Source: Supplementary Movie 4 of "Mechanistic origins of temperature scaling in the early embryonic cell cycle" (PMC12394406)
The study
The authors ask how temperature affects the timing of the early embryonic cell cycle in several ectothermic species. They film fertilized frog eggs and zebrafish embryos in a temperature-controlled chamber, compare them with published worm and fly data, and combine this with frog egg extracts and mathematical models.

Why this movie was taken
It is one of the recordings of Xenopus tropicalis embryos, here held at 26 °C; a companion movie shows the same species at 21 °C. Eggs were fertilized and imaged by time-lapse microscopy. No treatment, fluorescent marker or reporter is described, so colour and brightness should not be read as a signal. It is a single panel with several whole embryos, some cut off by the frame edge. The printed clock runs from 00:00 to 00:58 and is labelled "min"; it is most likely hours:minutes, about 58 min in all, but the format is not explained, and time zero is not stated to be fertilization. Playback is 10 frames per second. The frame interval and scale are not given.

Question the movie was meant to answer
Which early developmental events can be seen in each embryo at this temperature, and when does each occur?

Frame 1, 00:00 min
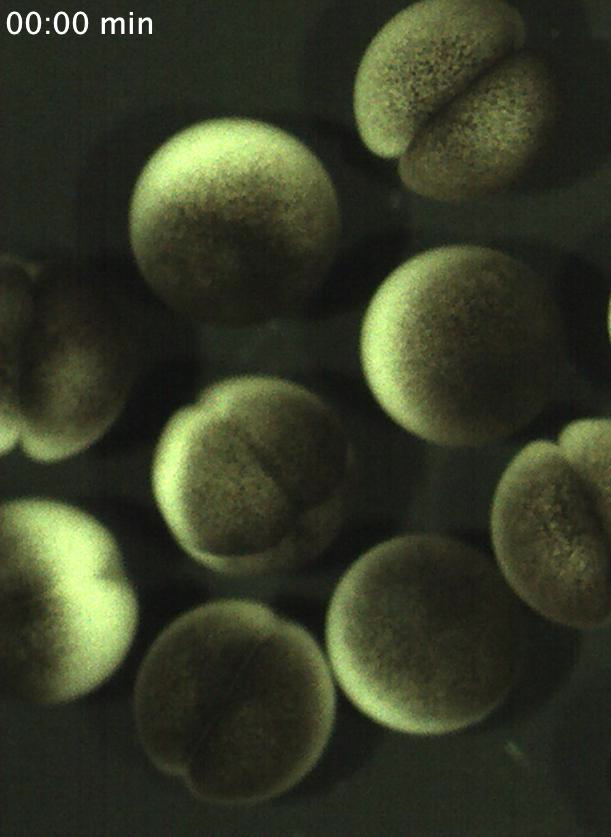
These are *Xenopus tropicalis* embryos, each a very large, yolk-filled egg that divides without growing. Early cleavages run on a cell-autonomous oscillator built from maternal stores: cyclin B accumulates and activates Cdk1, which drives mitosis and then triggers APC/C to destroy cyclin, and the fall in Cdk1 activity permits cytokinesis. Known from other frogs, an actomyosin furrow starts at the pigmented animal pole and spreads toward the yolky vegetal side while new membrane is added behind it. Furrowing is therefore a visible readout of a hidden clock, and the experiment asks how fast that clock runs at 26 °C.

The embryos are already out of step. Three remain smooth, undivided spheres, either zygotes that have not yet furrowed or unfertilized eggs; only later frames can tell. Three others, at the top and both side edges, have a deep cleft separating two rounded blastomeres, consistent with first cleavage. The lowest embryo carries a shallow line across its surface with notches at both ends, so its furrow is probably still ingressing. The central embryo has a surface furrow too, and its lower-left neighbour shows a marginal notch, but their orientation makes their stage uncertain. Because zero is not stated to be fertilization, intervals between successive cleavages will be the safer measure.

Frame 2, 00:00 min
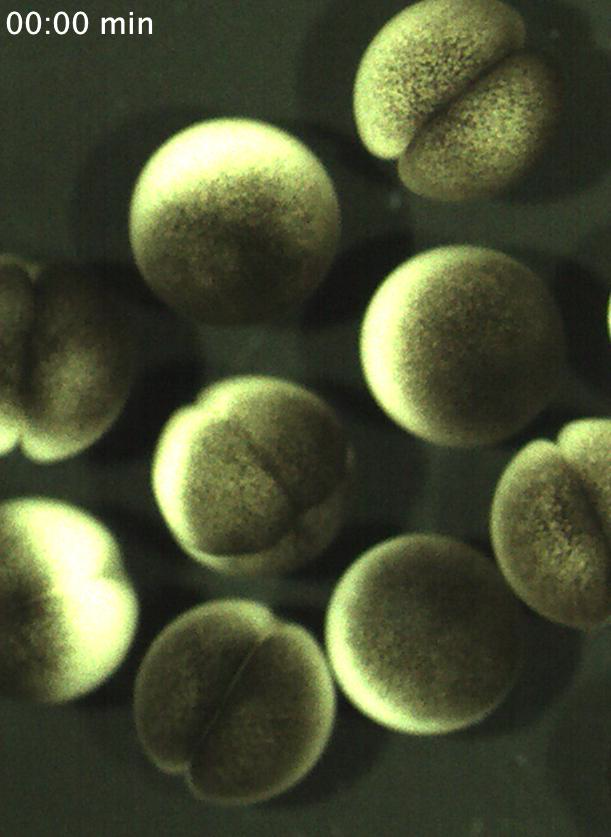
No embryo visibly advanced its cell cycle over this interval. The clock still reads 00:00, every outline and furrow keeps its position, and the smooth eggs stay smooth. All the embryos brighten together, which is a change in illumination or exposure and not pigment movement or cortical contraction. The sharper line across the lowest embryo therefore cannot be counted as furrow ingression.

The clearer view does refine the starting stages. The central embryo has a diagonal furrow that meets a second, curved boundary near its lower edge, so it probably has more than two blastomeres and may be a cycle ahead of its neighbours. Irregular cleavage, for example after polyspermy, which is known in frogs, could also give such a pattern. Its next division should help to decide. The three undivided eggs could still be late zygotes or unfertilized.

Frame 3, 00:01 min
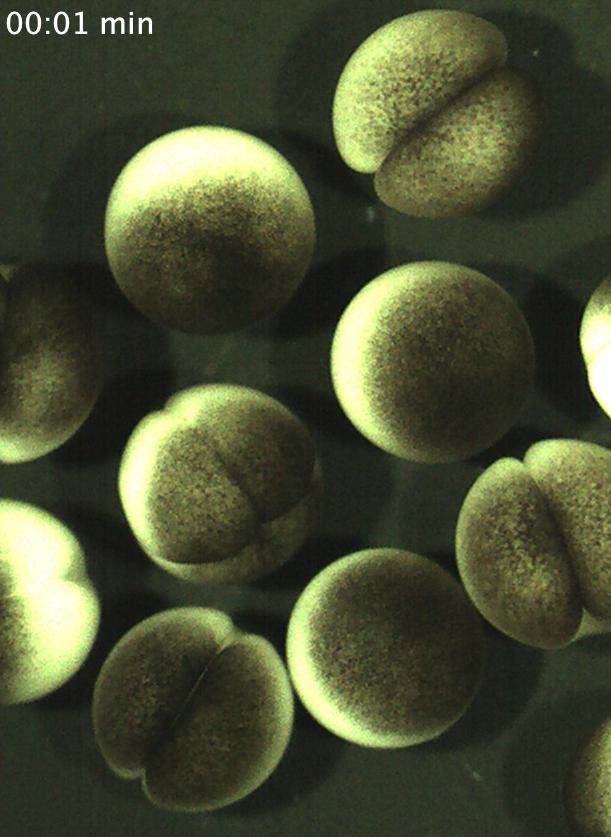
No embryo reaches a new stage: no blastomere divides, and none of the three smooth eggs starts a furrow. The lowest embryo may advance within its cleavage, because the notches at the ends of its furrow look deeper and the pale line between them shortens as the surface there begins to sink, although sharper focus could add to the impression. The whole group also shifts together with a slight turn, which is movement of the dish or of the field, not cortical rotation or contraction in individual eggs. A minute is short compared with a cleavage cycle in this species, known to last tens of minutes at cooler temperatures, so the stillness of the smooth eggs says nothing about whether the Cdk1 oscillator is running inside them.

The shift brings more tissue into view. The embryo at the right edge now shows more of its second blastomere, with a deep cleft between the two, supporting a well-advanced first cleavage. In the central embryo, the diagonal furrow reaches the curved boundary, and a faint groove seems to continue into the paler region beyond it. That favours at least three cells, probably four or more, but whether they arose by normal or irregular cleavage is still open.

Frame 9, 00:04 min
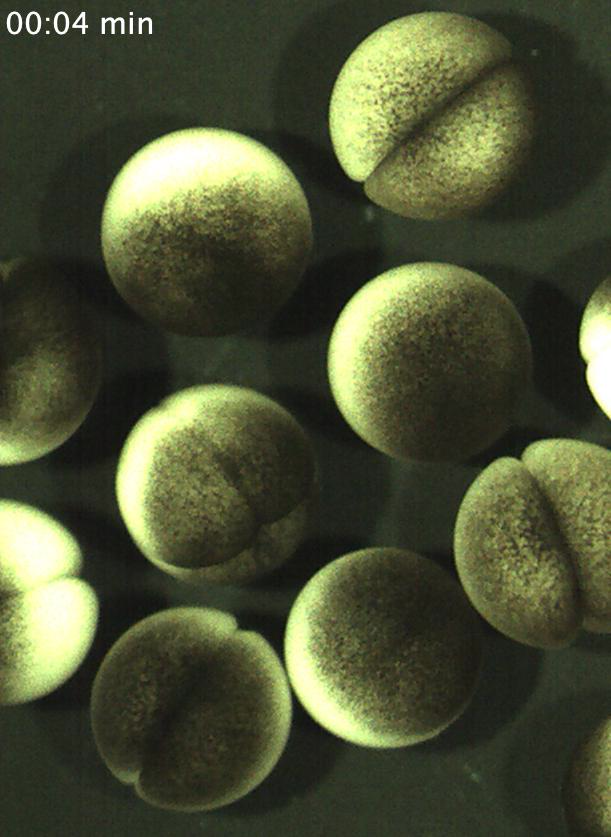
The dividing embryos are now in different parts of cytokinesis. In the pale-surfaced embryo at the left edge, the shallow marginal notch deepens steadily into a narrow cleft between two lobes. Its furrow is therefore cutting through what is probably the yolky vegetal side, where ingression in frogs is known to be late and slow because yolk resists the contractile ring.

The top embryo does the opposite: its two blastomeres settle against each other, the notch at the end of the cleft shrinks, and the embryo regains a nearly round outline by about 00:03. That suggests the cortex is relaxing. In amphibian eggs a relaxation wave is known to coincide with entry into M phase and a contraction wave with exit from it (PMC5636809), so this embryo may be approaching its next mitosis. Changing adhesion could contribute, and the movie reports neither tension nor Cdk1. In the lowest embryo, the thin line across the surface gives way to a broader trough, so its furrow is also remodelling.

The three smooth eggs still show no furrow, and the central embryo adds no clear new cell.

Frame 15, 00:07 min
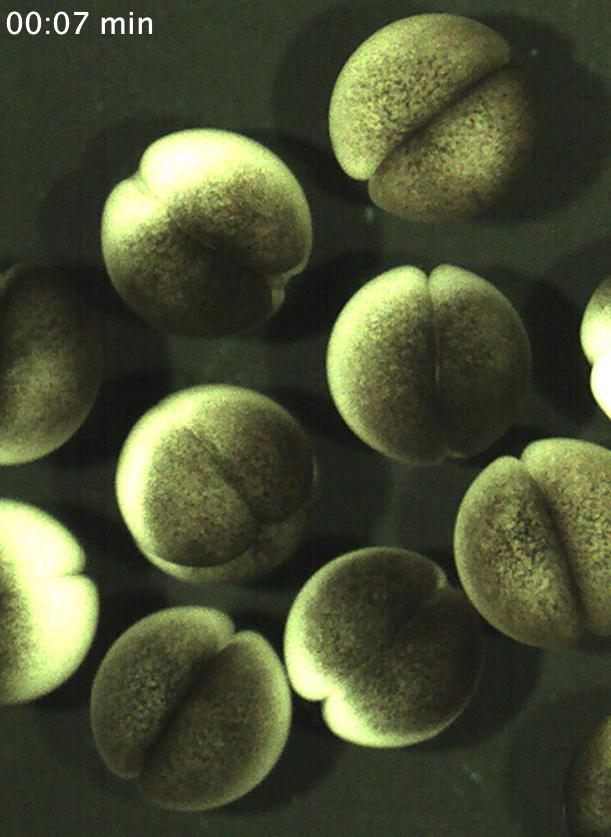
All three smooth eggs now begin cleavage, which makes them late zygotes at first division and all but rules out the earlier alternative that they were unfertilized. The egg right of centre and the one near the bottom indent at about 00:05, and the upper-left egg follows about a minute later. In each, a thin line crosses the pigmented surface within a minute or so, then notches deepen at the margins. In the upper-left egg, the line appears on the surface before the margins indent, as expected for an actomyosin furrow spreading around the cortex.

Their near-synchrony probably reflects similar fertilization times and the same temperature-set clock: Cdk1 activity has presumably fallen enough for the furrow to assemble. The pale line fades as the surface folds inward; it may be pigment-poor membrane or glancing light.

The lowest embryo's trough becomes a sharp cleft between rounded daughters, so its cytokinesis has advanced. The left-edge embryo's lobes instead flatten together, as the top embryo's did, so its cortex is probably relaxing between divisions. The central embryo shows no new division.

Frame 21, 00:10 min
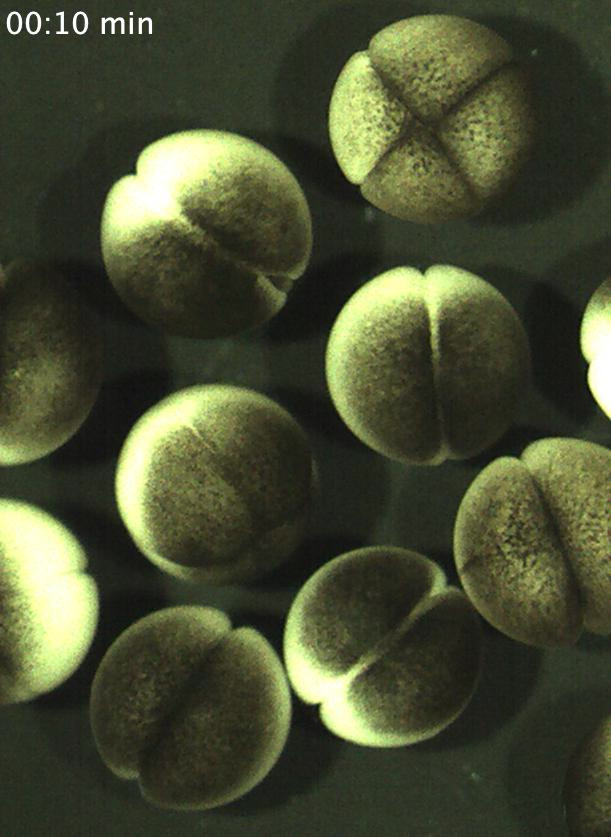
The top embryo completes the visible part of its second cleavage pattern, going from two to four cells. Faint furrows appear in its blastomeres at about 00:07 to 00:08 and cross the pigmented surface within about a minute, perpendicular to the first cleft. Both daughters divide almost together, as expected if they inherited the same cytoplasmic clock phase, though deeper cytokinesis may be unfinished. The rounding-off seen by 00:03 therefore came only about four minutes before this furrowing, which fits relaxation on the way into mitosis. The right-edge embryo follows, with a short furrow entering its visible blastomere from the margin at about 00:09.

In the three embryos at first cleavage, a pale strip opens along the furrow and, in the two seen most squarely, roughly doubles in width between 00:07 and 00:09. Its persistence favours pigment-poor new membrane, known in frogs to be added behind the contractile ring, over glancing light.

The central embryo's boundaries soften, perhaps as its cells flatten together, while one end of its diagonal furrow opens as a short pale line; its cell number remains unresolved.

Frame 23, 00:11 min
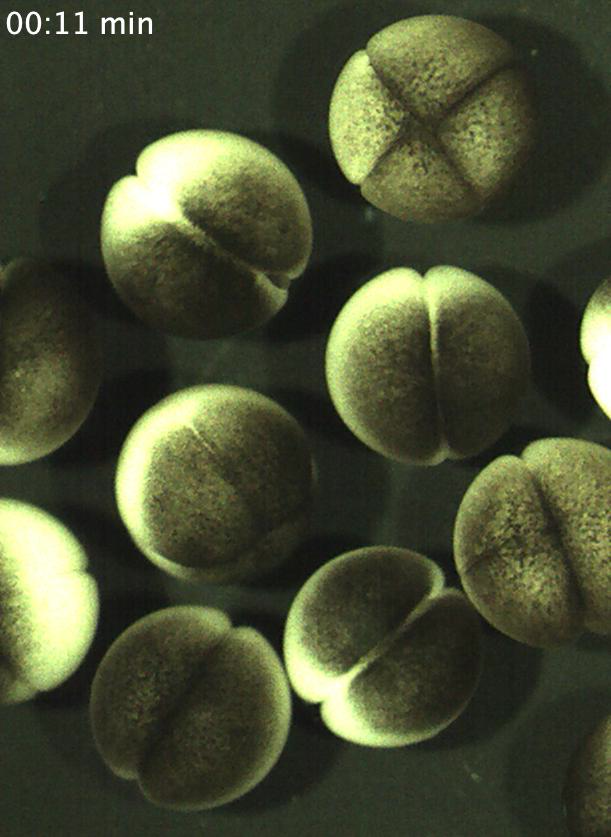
The right-edge embryo carries its second cleavage forward. The furrow that entered its visible blastomere from the margin now reaches farther across the pigmented surface toward the first cleft, roughly at right angles to it. It trails the top embryo, which holds its four-cell pattern, by about two minutes, so their oscillators are probably only slightly out of phase. The left-edge embryo now follows: a dark groove appears in its pigmented region at about 00:10 and by 00:11 runs out to notch the pale margin, well away from the first cleft. This is probably its second furrow, coming just after its two lobes had flattened together.

In the embryo right of centre, the pale strip along the first furrow narrows by about a quarter from its 00:09 maximum as the blastomere edges draw together; near the bottom it hardly changes. Probably the daughters are closing over the newly inserted membrane, hiding it rather than removing it; continued infolding would look similar. Neither shows a second furrow, and the central embryo remains unresolved.

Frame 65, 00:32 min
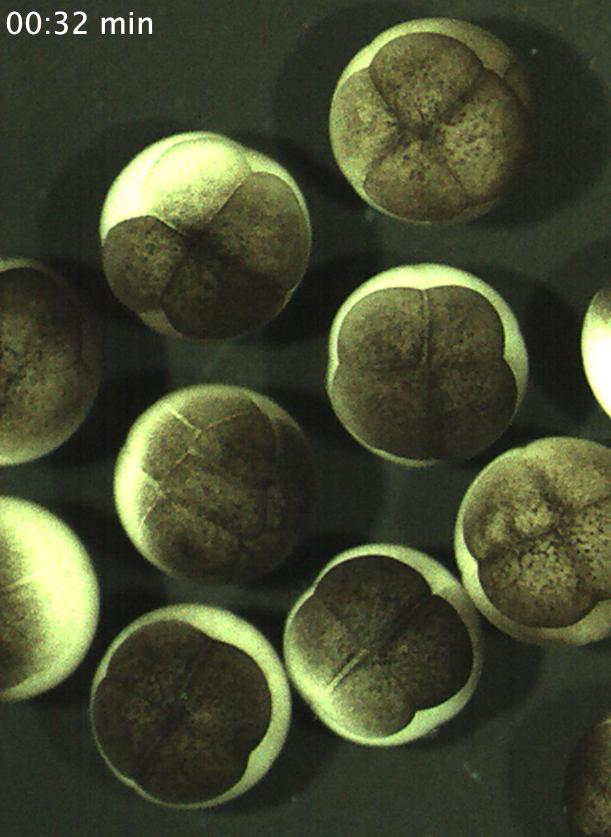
The embryos reach about the eight-cell stage, although the route there is largely unseen. In most, a pigmented animal quartet sits on a pale rim of larger vegetal cells, the pattern of third cleavage, which in Xenopus lies slightly above the equator toward the animal pole (PMC4684228), probably because yolk displaces the spindles.

The picture is exactly the same from 00:11 to 00:31 while the clock runs, then all embryos appear transformed at 00:32. This is a recording gap, not mitotic arrest, so no division in those 20 minutes can be timed.

If the clock is right, embryos first furrowing at 00:05 to 00:06 divided twice more by 00:32, so their average cycle was no longer than about 13 minutes. The top embryo, four-celled by 00:08, shows only third cleavage, so its average cycle must be longer than about 12. The right-edge embryo also shows a pigmented quartet over a pale rim, with no fourth furrow yet.

The central embryo now has many uneven cells separated by pale grooves. It has divided, but irregular cleavage remains possible.

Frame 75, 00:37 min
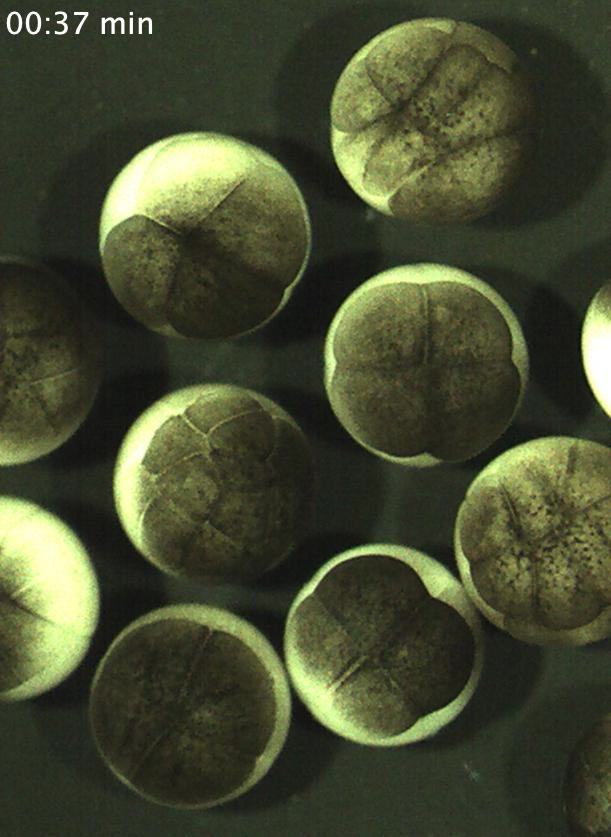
The leading embryos now enter another cleavage, in sequence. In the top embryo, furrows start in the pigmented quartet at about 00:33 and cross it by 00:35, leaving about twice as many animal-surface cells. The left-edge embryo follows at 00:34 with a dark furrow that runs from its pigmented side across the pale surface, and the right-edge embryo at about 00:36 with new radial furrows. If third cleavage passed in the recording gap, this is the fourth, and the intervals since these embryos' second furrows, about 24 to 27 minutes, cover two cycles of 12 to 13 minutes each; if third cleavage had not occurred, they would be one long cycle.

The central embryo gains boundaries from about 00:35 and its cells bulge apart, so it too is dividing, still unevenly.

The lowest embryo's lobes flatten soon after 00:32, and at 00:37 short dark grooves, probably the start of new furrows, appear beside its pole. The upper-left embryo flattens more gradually, without furrows. The top embryo also flattened before its second cleavage, so flattening probably marks an approaching division, as expected if it reflects the relaxation known to accompany M-phase entry (PMC5636809). The embryos right of centre and near the bottom stay lobed.

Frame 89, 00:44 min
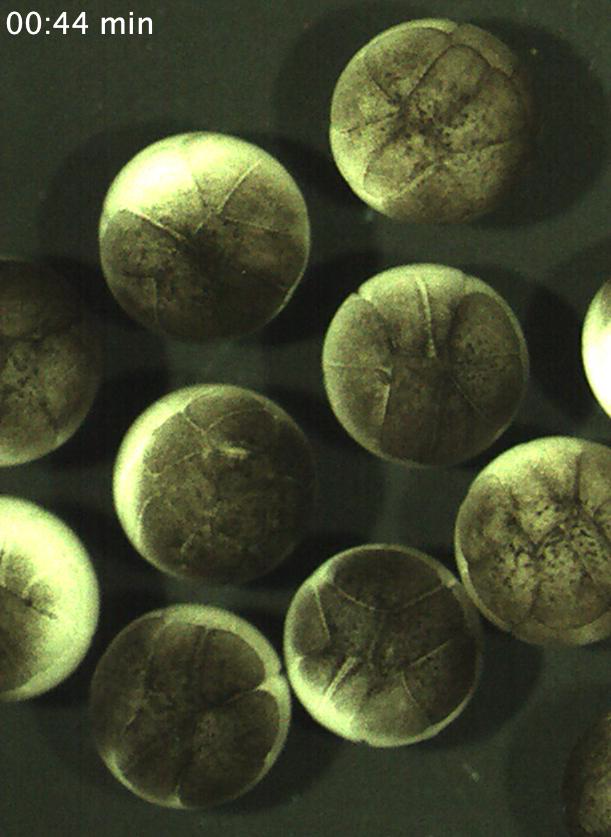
The later embryos now divide their animal cells, which confirms that the earlier flattening preceded cleavage. The lowest embryo goes first: the short grooves of 00:37 lengthen into furrows across its pigmented surface by 00:38 and open into clefts by 00:40. In the embryos right of centre and near the bottom, the four lobes first spread and flatten over the pale vegetal rim until about 00:41. By 00:43, thin furrows split their animal quartets, and the cells begin to part by 00:44. The upper-left embryo furrows at almost the same time. The flattening probably reflects a cortical tension change before cytokinesis, but this movie does not measure tension.

If these are fourth cleavages, the 37 to 38 minutes since first furrowing spans three cycles of about 12 to 13 minutes. That agrees with the top embryo's estimate and favours an unseen third cleavage over one long cycle. The lag of about ten minutes behind the top embryo fits independent clocks running at one temperature-set rate. The top embryo shows no clear new round yet.

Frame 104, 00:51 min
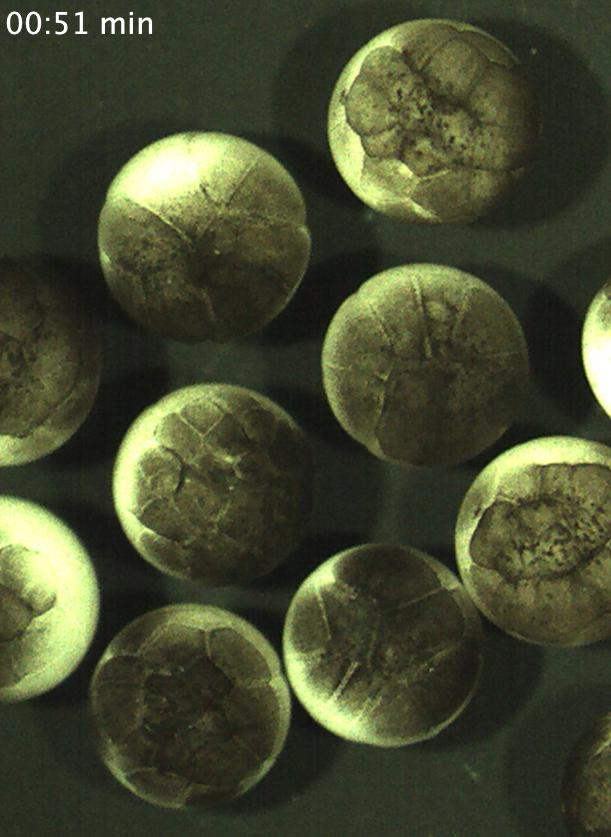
The leading embryos now divide again, and the new furrows run around the animal pole instead of radiating from it. In the top embryo, a curved boundary appears at about 00:46 and by 00:48 sets a darkly pigmented group of polar cells apart from paler cells outside it. The left-edge embryo gains a similar arc at about 00:47, the right-edge embryo a ring around its spotted polar cells at 00:48 to 00:49, and the lowest embryo an inner ring that starts at about 00:49 and is distinct by 00:51. This fits fifth cleavage, known in frogs to be largely latitudinal, although rounding cells also sharpen older boundaries, as the scalloped outer edge of the right-edge embryo may show.

If so, each of these embryos gives a directly filmed cycle of about 12 to 13 minutes, close to the averages across the recording gap; the oscillator shows no obvious slowing.

The central embryo divides at 00:48 to 00:50 into smaller, rounded cells, about 13 minutes after its last round, so its clock keeps the same pace despite its uneven pattern. In the upper-left embryo, clefts open and then flatten by 00:51, probably ahead of its next division. The embryo right of centre shows only faint short lines near its pole, too indistinct to call furrows.

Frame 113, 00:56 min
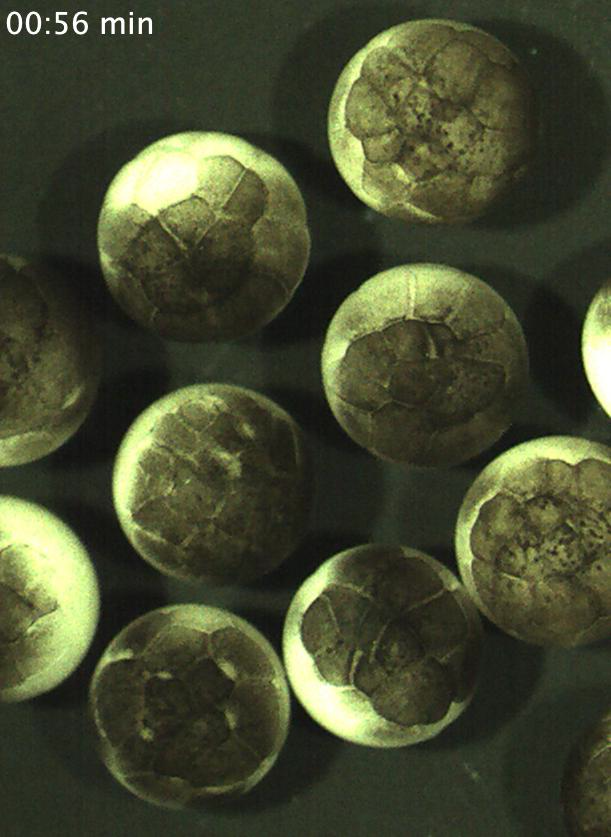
The three later embryos now make what is probably their fifth cleavage, encircling the animal pole as the leaders did. A curved boundary forms at about 00:54 in the embryos right of centre and near the bottom, and at about 00:55 in the upper-left one. By 00:56 it has become a scalloped edge around darkly pigmented cells that bulge outward. Right of centre, it crosses older radial borders, which favours new furrows; near the bottom, rounding animal cells could partly be re-exposing the third-cleavage boundary.

Fourth furrows appeared near 00:43, so this cycle lasted about 11 to 12 minutes, close to the average of just over 12 since first cleavage. The clock therefore still shows no clear slowing.

The lowest embryo opens pale gaps at its inner cell corners from about 00:52, probably pigment-poor new membrane, while its ring persists. The right-edge embryo's ring, already formed, opens a similar pale wedge at one corner from about 00:52, so membrane is probably still being added there; no further round is clear. The top and central embryos' cells flatten together, perhaps ahead of division.

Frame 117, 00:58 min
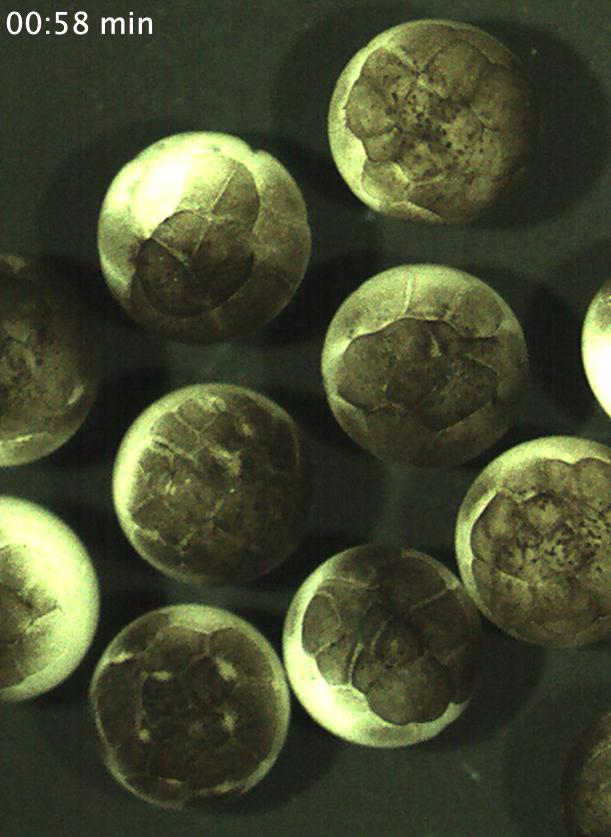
The upper-left embryo carries its probable fifth cleavage round the rest of the animal pole. The boundary that was faint on the far side of its dark polar cells sharpens into an almost continuous curve by 00:57 and deepens by 00:58, while the outer cells part at a new notch in the margin. This stepwise progress suggests a furrow still ingressing, although rounding cells could add to the contrast. Right of centre and near the bottom, the encircling boundaries persist, and right of centre the scallops partly smooth out, perhaps as daughter cells press together.

In the lowest embryo, the pale gaps at the inner cell corners grow slightly as the ring between them loses contrast, consistent with flattening after division. The top and right-edge embryos show no clear sixth cleavage. At about 12 minutes per cycle, the top embryo's next furrows would be due near 00:58 to 01:00, so their absence when the movie ends does not indicate slowing. The central embryo's cell number and route remain unresolved.

